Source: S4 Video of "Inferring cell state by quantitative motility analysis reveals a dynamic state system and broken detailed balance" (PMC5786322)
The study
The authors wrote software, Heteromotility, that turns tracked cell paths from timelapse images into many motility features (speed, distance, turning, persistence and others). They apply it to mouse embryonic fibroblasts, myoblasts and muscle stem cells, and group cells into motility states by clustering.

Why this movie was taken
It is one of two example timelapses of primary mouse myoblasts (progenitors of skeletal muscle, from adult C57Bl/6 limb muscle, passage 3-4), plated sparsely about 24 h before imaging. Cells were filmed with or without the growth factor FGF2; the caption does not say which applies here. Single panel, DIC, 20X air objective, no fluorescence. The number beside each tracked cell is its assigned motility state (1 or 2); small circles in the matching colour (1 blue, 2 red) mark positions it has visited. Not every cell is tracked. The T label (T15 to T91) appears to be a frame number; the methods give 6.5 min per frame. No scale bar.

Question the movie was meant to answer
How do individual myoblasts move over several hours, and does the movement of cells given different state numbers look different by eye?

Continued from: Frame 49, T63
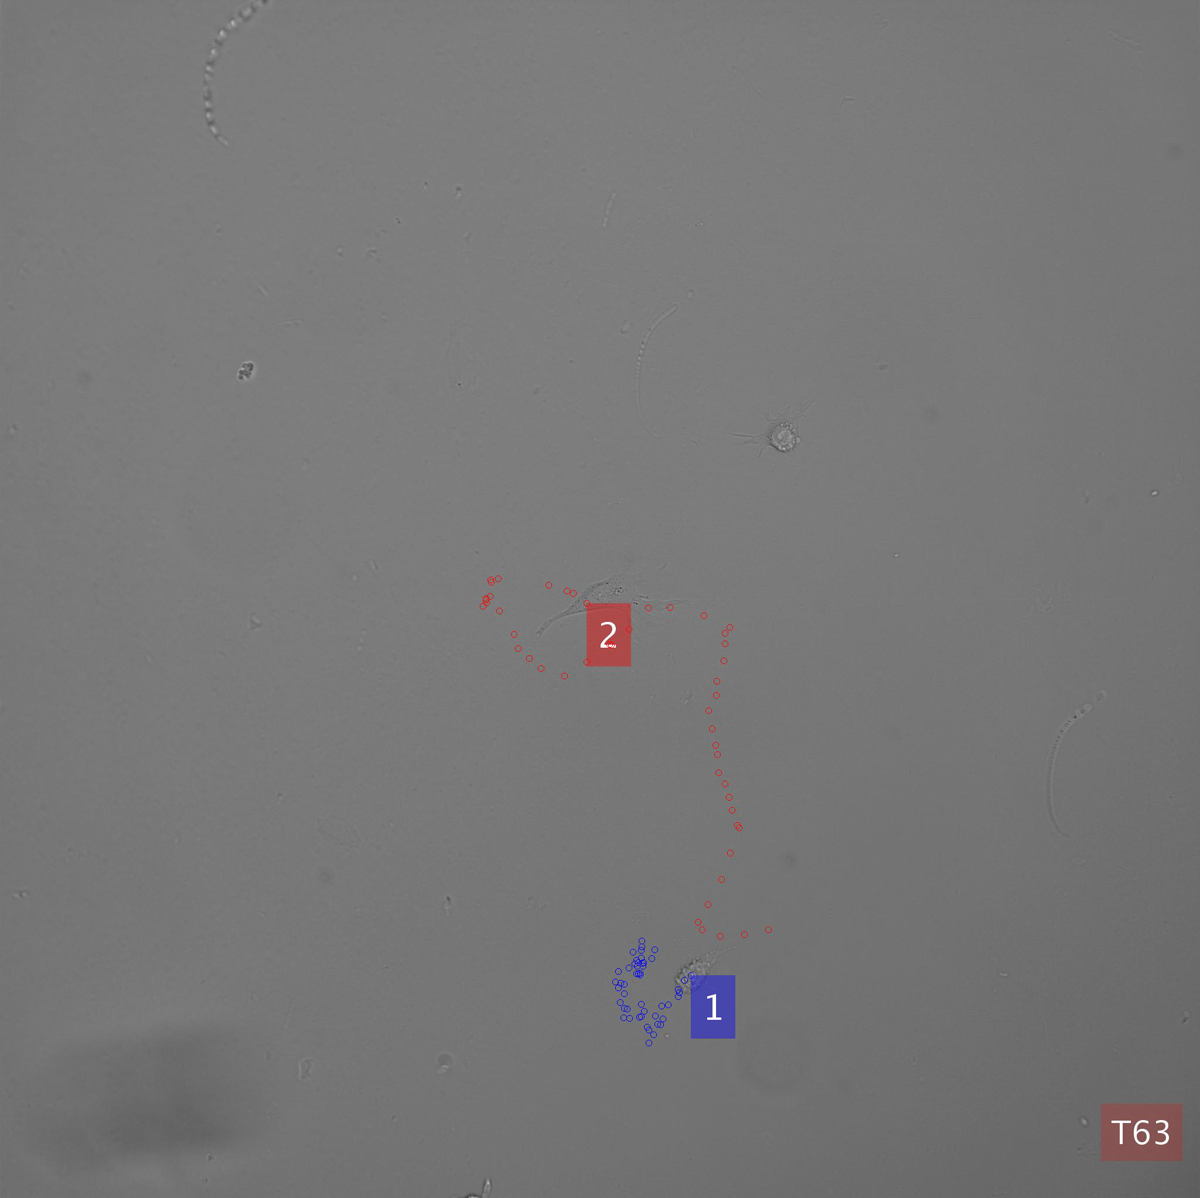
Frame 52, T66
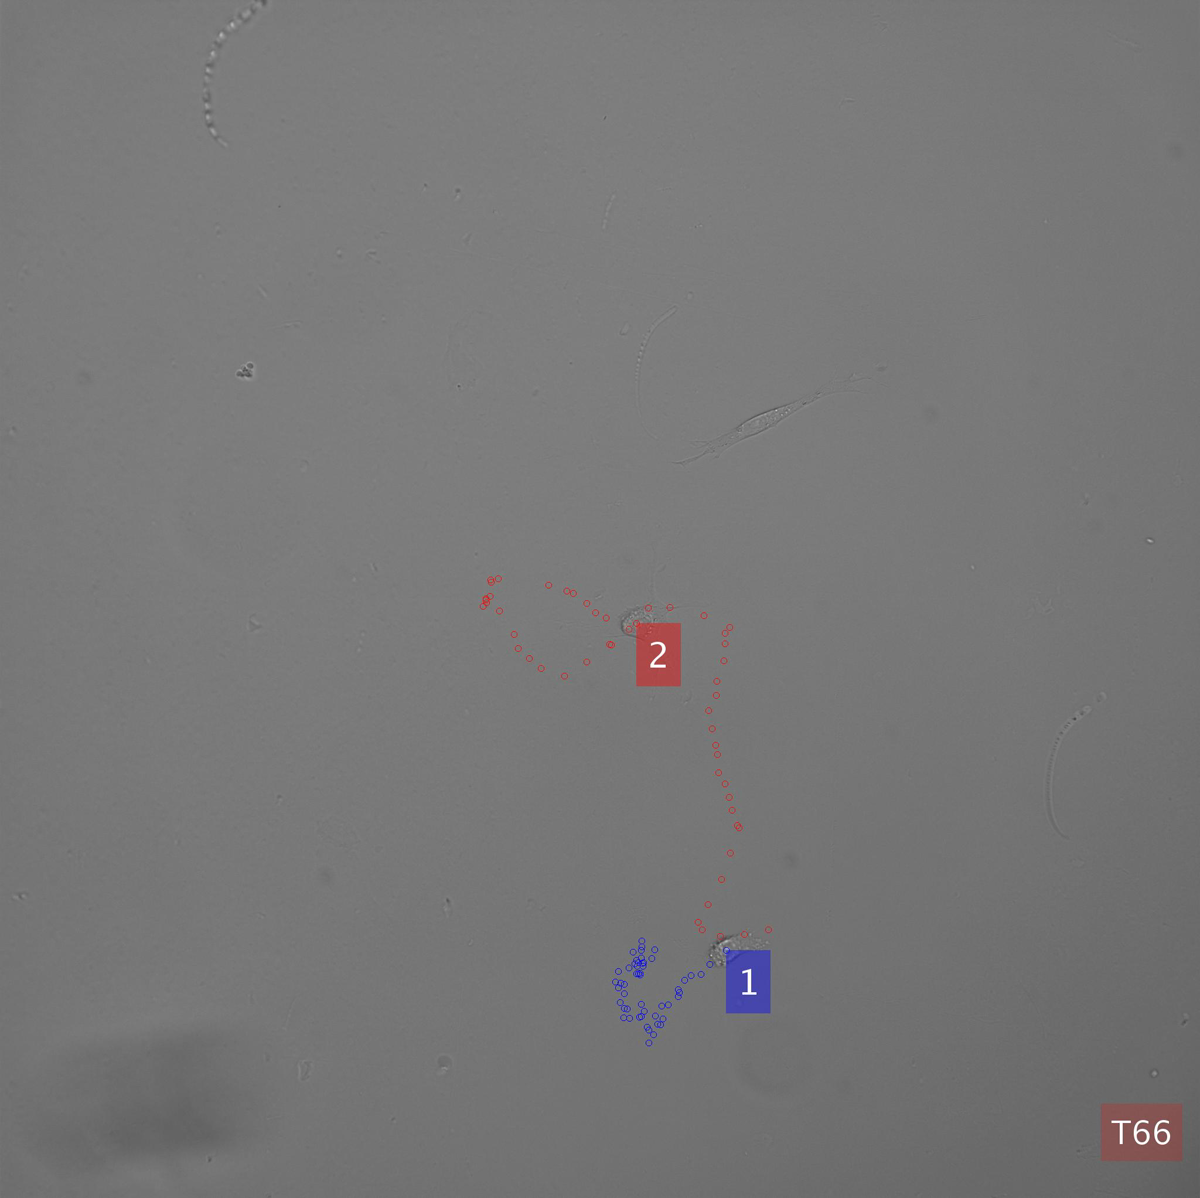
The state 1 myoblast is now making its most coordinated run so far. Its leading process lengthens clearly by T64 while the body barely shifts. The body then follows in increasing steps, ending more than one diameter further on by T66 and stretched along the same heading. Actin extension and new adhesion probably prepared the path for myosin II traction, this time without a slip back. The directional bias suspected at T63 is strengthened, so this cell can keep its polarity for at least several frames.

The state 2 myoblast continues its reversed course in short steps while its long rear process persists through T65. By T66 that process is gone and the body has rounded up after a larger step, consistent with rear adhesions releasing. Only fine threads remain to one side, so its next front is unclear.

The untracked myoblast flattens from round to spindle by T64, then lengthens at both ends with little body travel, probably another tug-of-war. The lower spindle has left the field.

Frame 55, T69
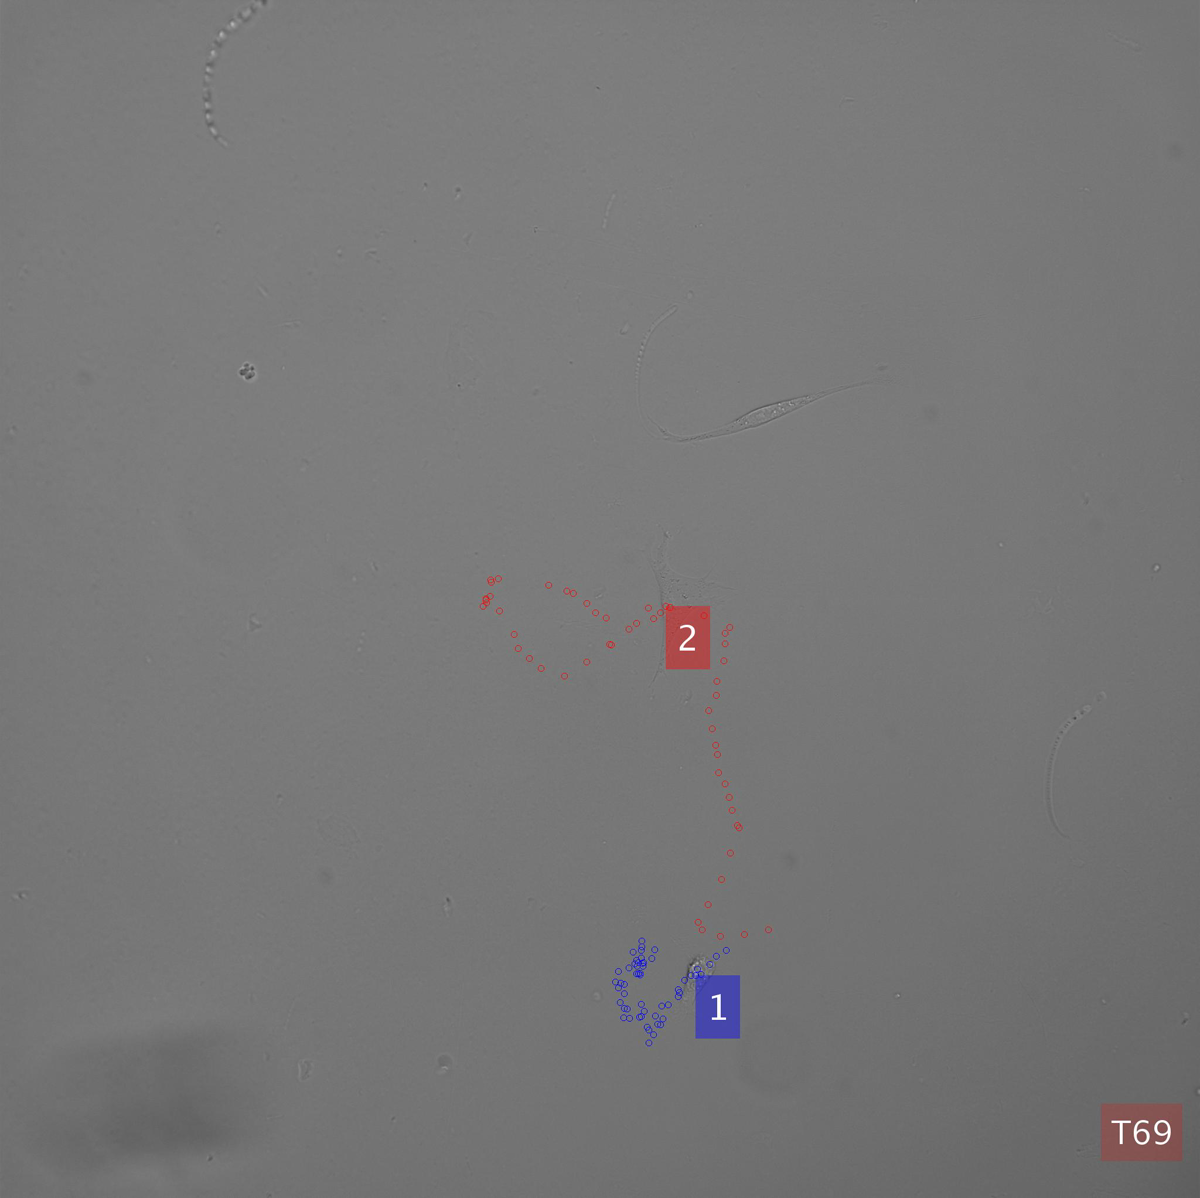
The state 1 myoblast loses the front that drove its best run. Its leading process is gone by T67 and the body rounds up, then backs along its own path by about one diameter by T69, knobbly again. The slip back that seemed absent at T66 was therefore only delayed. Front adhesions probably failed or were disassembled, so myosin II tension may have started the retreat. But a narrow process points back along the path by T68, so a new front on that side probably carries it on.

The state 2 myoblast does the opposite, going from round to widely spread within about 20 minutes. A long forked process extends sideways by T67, and by T68–T69 the body is a thin sheet with processes on several sides, partly hidden by its label. Its steps shorten, so new adhesion is probably being spread among competing fronts, gaining grip rather than distance.

The untracked myoblast stays stretched with its body nearly fixed. One end holds while the other shifts to a new line, so the tug-of-war continues.

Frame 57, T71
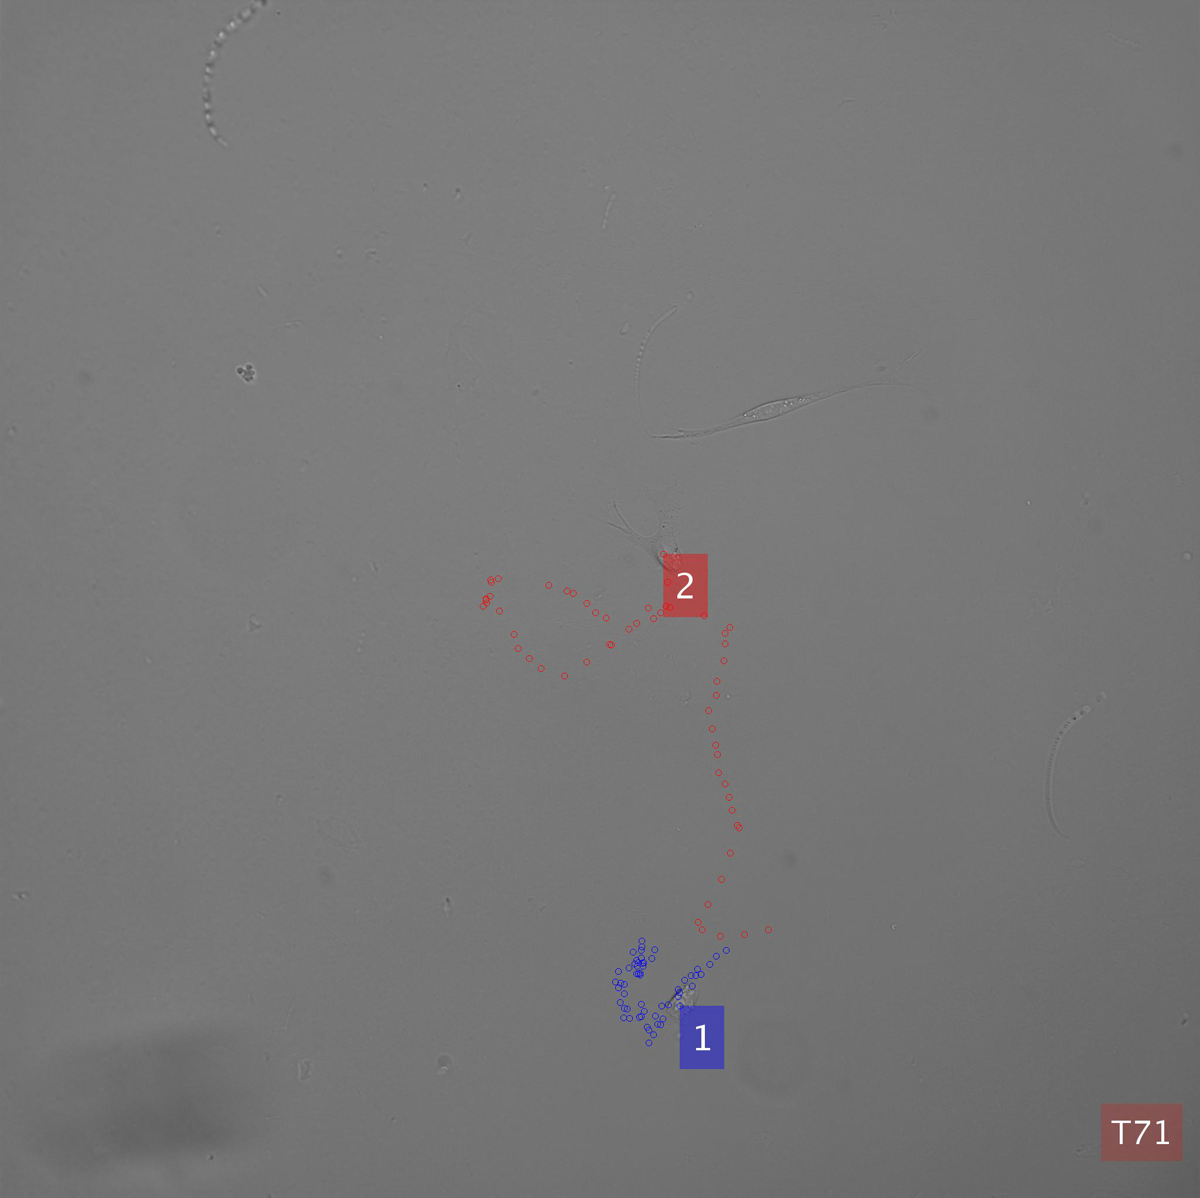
The state 2 myoblast turns its wide spread into travel by committing to one of its competing fronts. At T69 it held processes on several sides. By T70 the one pointing back along its old path is gone, and the body has moved toward the process facing the untracked cell, continuing that way at T71. Losing the opposing grip probably let myosin II pull the body forward, so the spreading prepared a new run. New branched processes fan out ahead and to one side by T71, but they have not reached the untracked cell, so contact cannot explain the heading.

The state 1 myoblast keeps reversing, moving another cell diameter or so back along its path in two steps while becoming angular. Such steady continuation, after the process seen on that side at T68, fits a new front better than passive recoil, though its label hides part of the margin.

The untracked myoblast extends fine tips at both ends with little body travel, so its tug-of-war remains unresolved.

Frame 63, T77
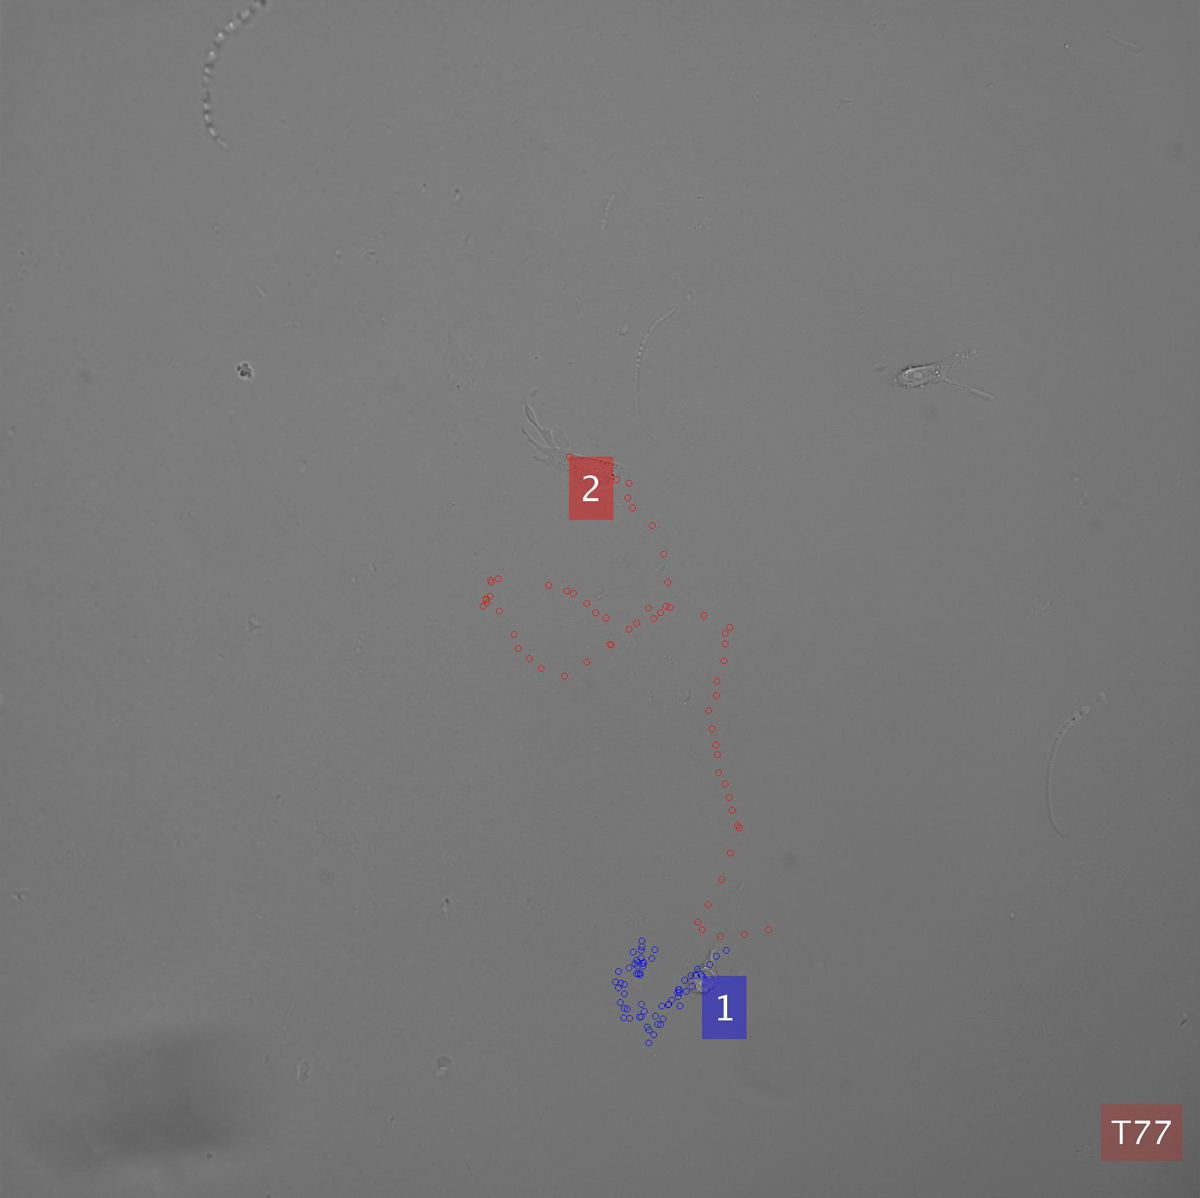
The untracked myoblast breaks its long tug-of-war by letting go of the end facing the state 2 cell. That end draws back slightly by T73, then collapses into the body by T74. The shortened cell then crawls steadily the other way, reaching T77 with a rounded back and a forked front. As in its earlier release, rear integrin adhesions probably failed under myosin II tension while the opposite front held.

The state 2 myoblast approaches in a long step, and at T72 one of its processes reaches to within less than a cell width of the untracked cell's thin end. By T73 that process is gone and the cell is turning aside; it slows while long processes extend in the new direction. By T77 the body has jumped toward their branched tips, another case of protrusion before translocation. Both cells withdraw just after this closest approach, so a contact response is possible, but no touch is visible and coincidence cannot be excluded.

The state 1 myoblast ends its reversal and is stretched along its earlier path by T74, hardly moving while processes extend at both ends. By T77 it makes its clearest step back along that path, behind a new process. The front I inferred at T71 was therefore short-lived.

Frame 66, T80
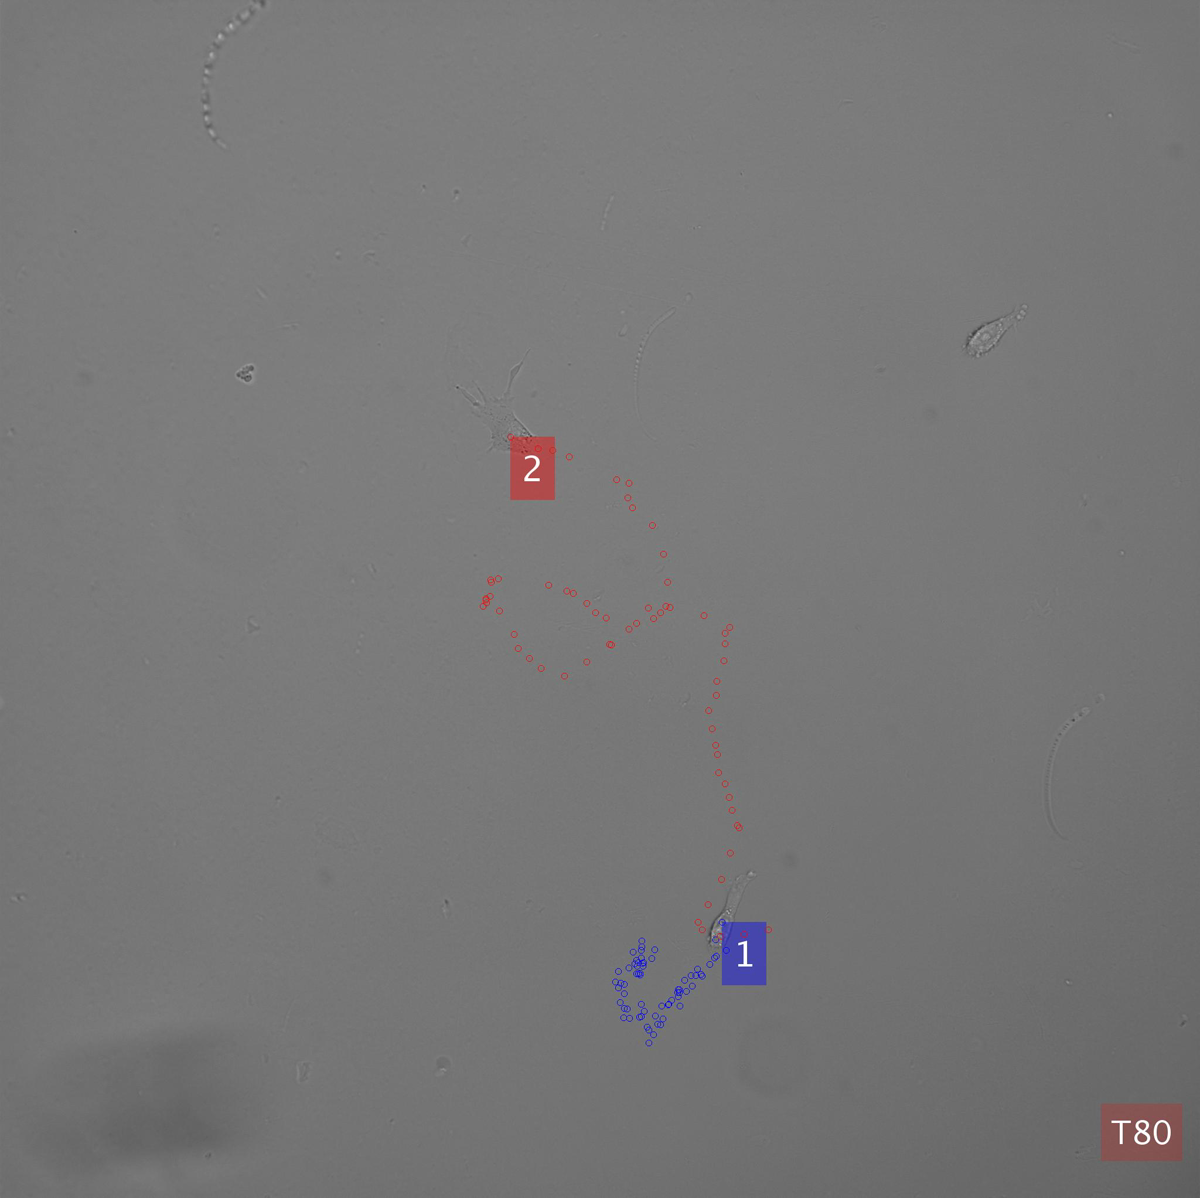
The state 1 myoblast makes its most persistent run yet, behind the longest front it has built. Its new process lengthens to about twice the body's length by T79, then its tip holds while the body closes in. The body follows in fairly even steps, covering about two diameters and passing its previous furthest point by T80. Firm front adhesions probably anchor myosin II traction. The heading resembles its T66 run, which later reversed, so this persistence may also lapse.

The untracked myoblast resolves its forked front in favour of one branch. The other has shortened by T78 and is gone by T79, and the body turns and travels steadily along the survivor, becoming teardrop-shaped. Unlike the state 2 cell's lost branches at T23, here one branch does set the heading.

The state 2 myoblast keeps moving away from the untracked cell. It narrows its front to one long process at T79, then takes a larger step and fans out several processes at T80, leaving its next heading open.

